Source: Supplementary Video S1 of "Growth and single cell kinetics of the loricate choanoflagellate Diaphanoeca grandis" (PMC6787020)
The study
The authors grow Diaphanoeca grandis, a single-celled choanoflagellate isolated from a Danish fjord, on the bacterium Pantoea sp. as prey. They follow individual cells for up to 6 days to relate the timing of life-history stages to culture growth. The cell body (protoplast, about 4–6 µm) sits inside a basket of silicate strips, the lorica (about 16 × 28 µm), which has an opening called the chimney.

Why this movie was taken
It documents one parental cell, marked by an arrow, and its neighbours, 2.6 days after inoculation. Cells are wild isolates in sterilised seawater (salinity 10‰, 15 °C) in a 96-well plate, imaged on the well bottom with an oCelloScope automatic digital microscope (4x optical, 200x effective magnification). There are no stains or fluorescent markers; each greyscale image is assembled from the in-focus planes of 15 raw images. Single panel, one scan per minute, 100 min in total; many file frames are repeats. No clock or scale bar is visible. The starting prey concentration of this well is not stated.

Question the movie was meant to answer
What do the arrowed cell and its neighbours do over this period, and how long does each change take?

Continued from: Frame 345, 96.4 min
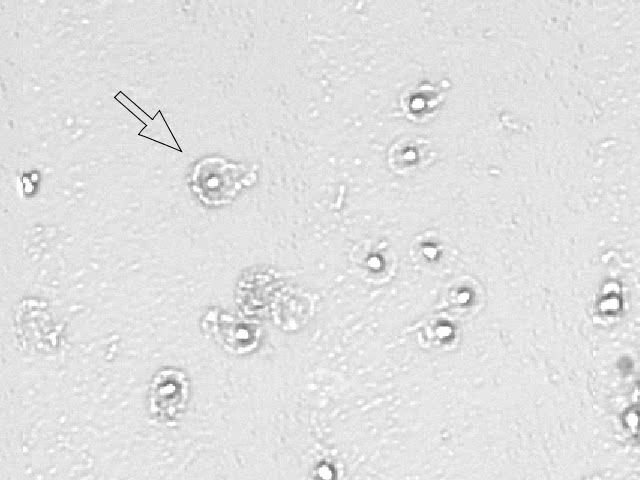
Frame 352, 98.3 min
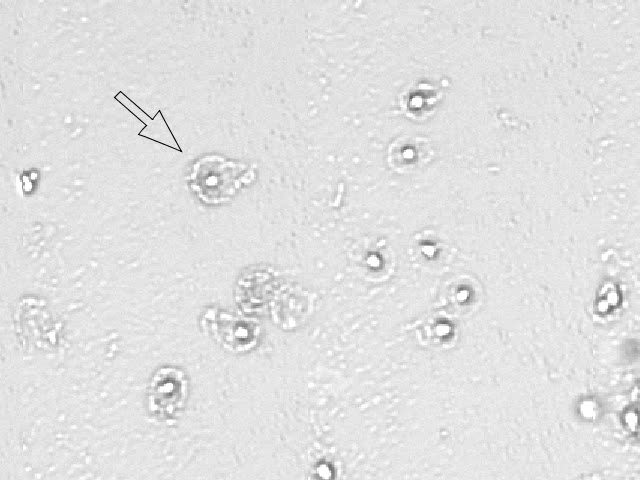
The distant neighbour is now cleaving, and it follows the same sequence as the arrowed parent. Its flattened protoplast lies obliquely by 97.2 min and by 98.3 shows two adjoining bright lobes, one of them nearer the presumed chimney. Marked elongation at 95.8 min to two lobes thus took two to three scans, close to the parent's pace. The bright cap ahead of it has thinned to an arc lying against the outer lobe, as the parent's arc did before it was lost from view. It could be stored strips being taken over by that daughter, or a cell extension. Whether the lobes have fully separated is unresolved.

A bright, rounded cell-like body without a visible lorica appears beside the loricate cell at the field edge by 97.2 min, then moves away by more than its own width by 98.3. It could be a juvenile leaving that cell, but no division was seen there, and its blurred outline equally fits a cell swimming or drifting in from above. The dark blurred body also shifts, broadens and fades further, probably drifting out of focus.

The juvenile stays in its new lorica, and the sister remains single.

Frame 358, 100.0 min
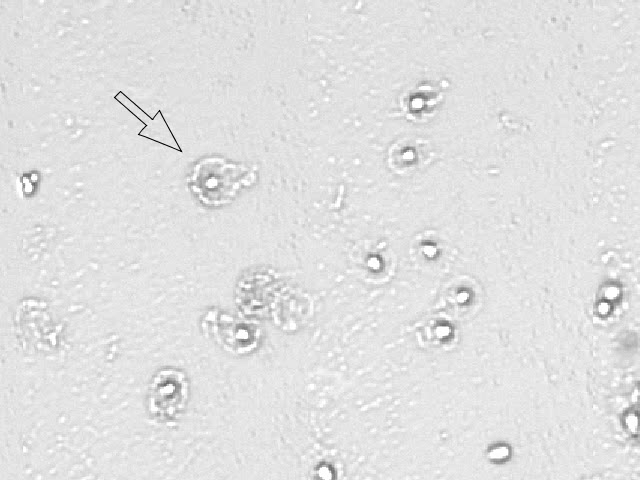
The distant neighbour has now completed visible cleavage: its adjoining lobes become two distinct round protoplasts by 98.9 min and stand slightly farther apart at 100.0. From marked elongation to two bodies took about three scans, as in the arrowed parent. Both daughters remain in the lorica, one nearer the presumed chimney, where the parent's departing juvenile lay. The thin arc on that side is no longer distinct at 100.0, so it may have merged with this outer daughter or be hidden by it, though strips and any bridge between the cells are unresolved. Exit is not seen before the movie ends.

The free cell beyond it moves about its own width by 98.9 min, then travels about four body lengths by 100.0, sharpening into a smooth bright oval without a lorica. It now closely resembles the first juvenile, which favours a juvenile swimming near the bottom over debris, but its parent remains unknown.

The first juvenile has kept its lorica for about 24 minutes. Its sister remains single, over 80 minutes after cleavage.

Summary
*Diaphanoeca grandis* feeds inside a silica lorica, and its division must equip a second cell with a basket. The arrowed cell withdrew a refractile extension by about 5 min and became oval, rounded up at 9.5, elongated by 12.6, showed two lobes by about 14 and two bodies by 15.4. Both daughters stayed in the parental lorica until the outer one left near the presumed chimney, between about 30.8 and 33.6 min.

This juvenile moved off without a visible basket, turned, paused and wandered, then became almost stationary. From about 70 min its protoplast shortened while an outline formed around it, nearly closed at 73.4 and clear at 75.6. The protoplast changed sides within the new lorica, or turned with it, by about 76.7 min and then stayed nearly at rest. Its sister kept the old lorica and stayed single.

A distant neighbour repeated the sequence: from 82 to 89 min its protoplast moved forward and turned oval while refractile bodies ahead of it shrank. It rounded at about 94 to 95, elongated at 95.8 and formed two bodies by 98.9. A free cell also appeared by 97.2. The sequence fits tectiform division, known from other work, but strips, collars and flagella are unresolved.

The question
The movie answers this clearly for the order and approximate timing in the arrowed cell, and partly for its neighbours. Elongation to two bodies took about 3 min (12.6 to 15.4), the wait before exit about 15 min, and exit about 3 min (30.8 to 33.6). The juvenile lacked a visible basket for about 36 min, then assembled one in about 3 to 5 min (70.0 to between 73.4 and 75.6; persisting at 83.2 and 100.0). One neighbour also went from elongation to two bodies in about three scans (95.8 to 98.9; still two at 100.0), but its daughter's exit is not seen. Visible preparation, from the first withdrawal or forward shift to elongation, lasted about 11 min in the parent and 13 min in this neighbour. Most others showed no clear division. Each duration rests on one or two cells, with an error of at least a minute.

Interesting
The juvenile's long basketless phase varies in motility, with moves of up to two body lengths giving way to small steps that look random before assembly. It may be dispersing, then settling before it spreads its strips. The timing is clear, but the link is a guess from one cell. Tracking many juveniles with high-speed imaging and a silica stain could test it.

Both dividing cells withdrew refractile material on the presumed chimney side, moved forward and turned oval, then rounded. A bright arc lay ahead of each as it cleaved and was lost from view as the outer daughter took that place. The arc could be strips passing to the juvenile, and the sequence might mark cells about to divide some ten minutes ahead. I am unsure what the material is, because a similar-looking neighbour kept its own and did not divide. Silica labelling or electron microscopy of followed cells would decide.

The juvenile's protoplast changed sides by about 76.7 min, soon after its basket formed, while the basket outline stayed nearly in place. The cell might move across the basket to its hanging position, or the whole unit might turn about its centre. The displacement is clear and its cause is not. High-magnification video with tracer beads would separate these and show when feeding flow begins.

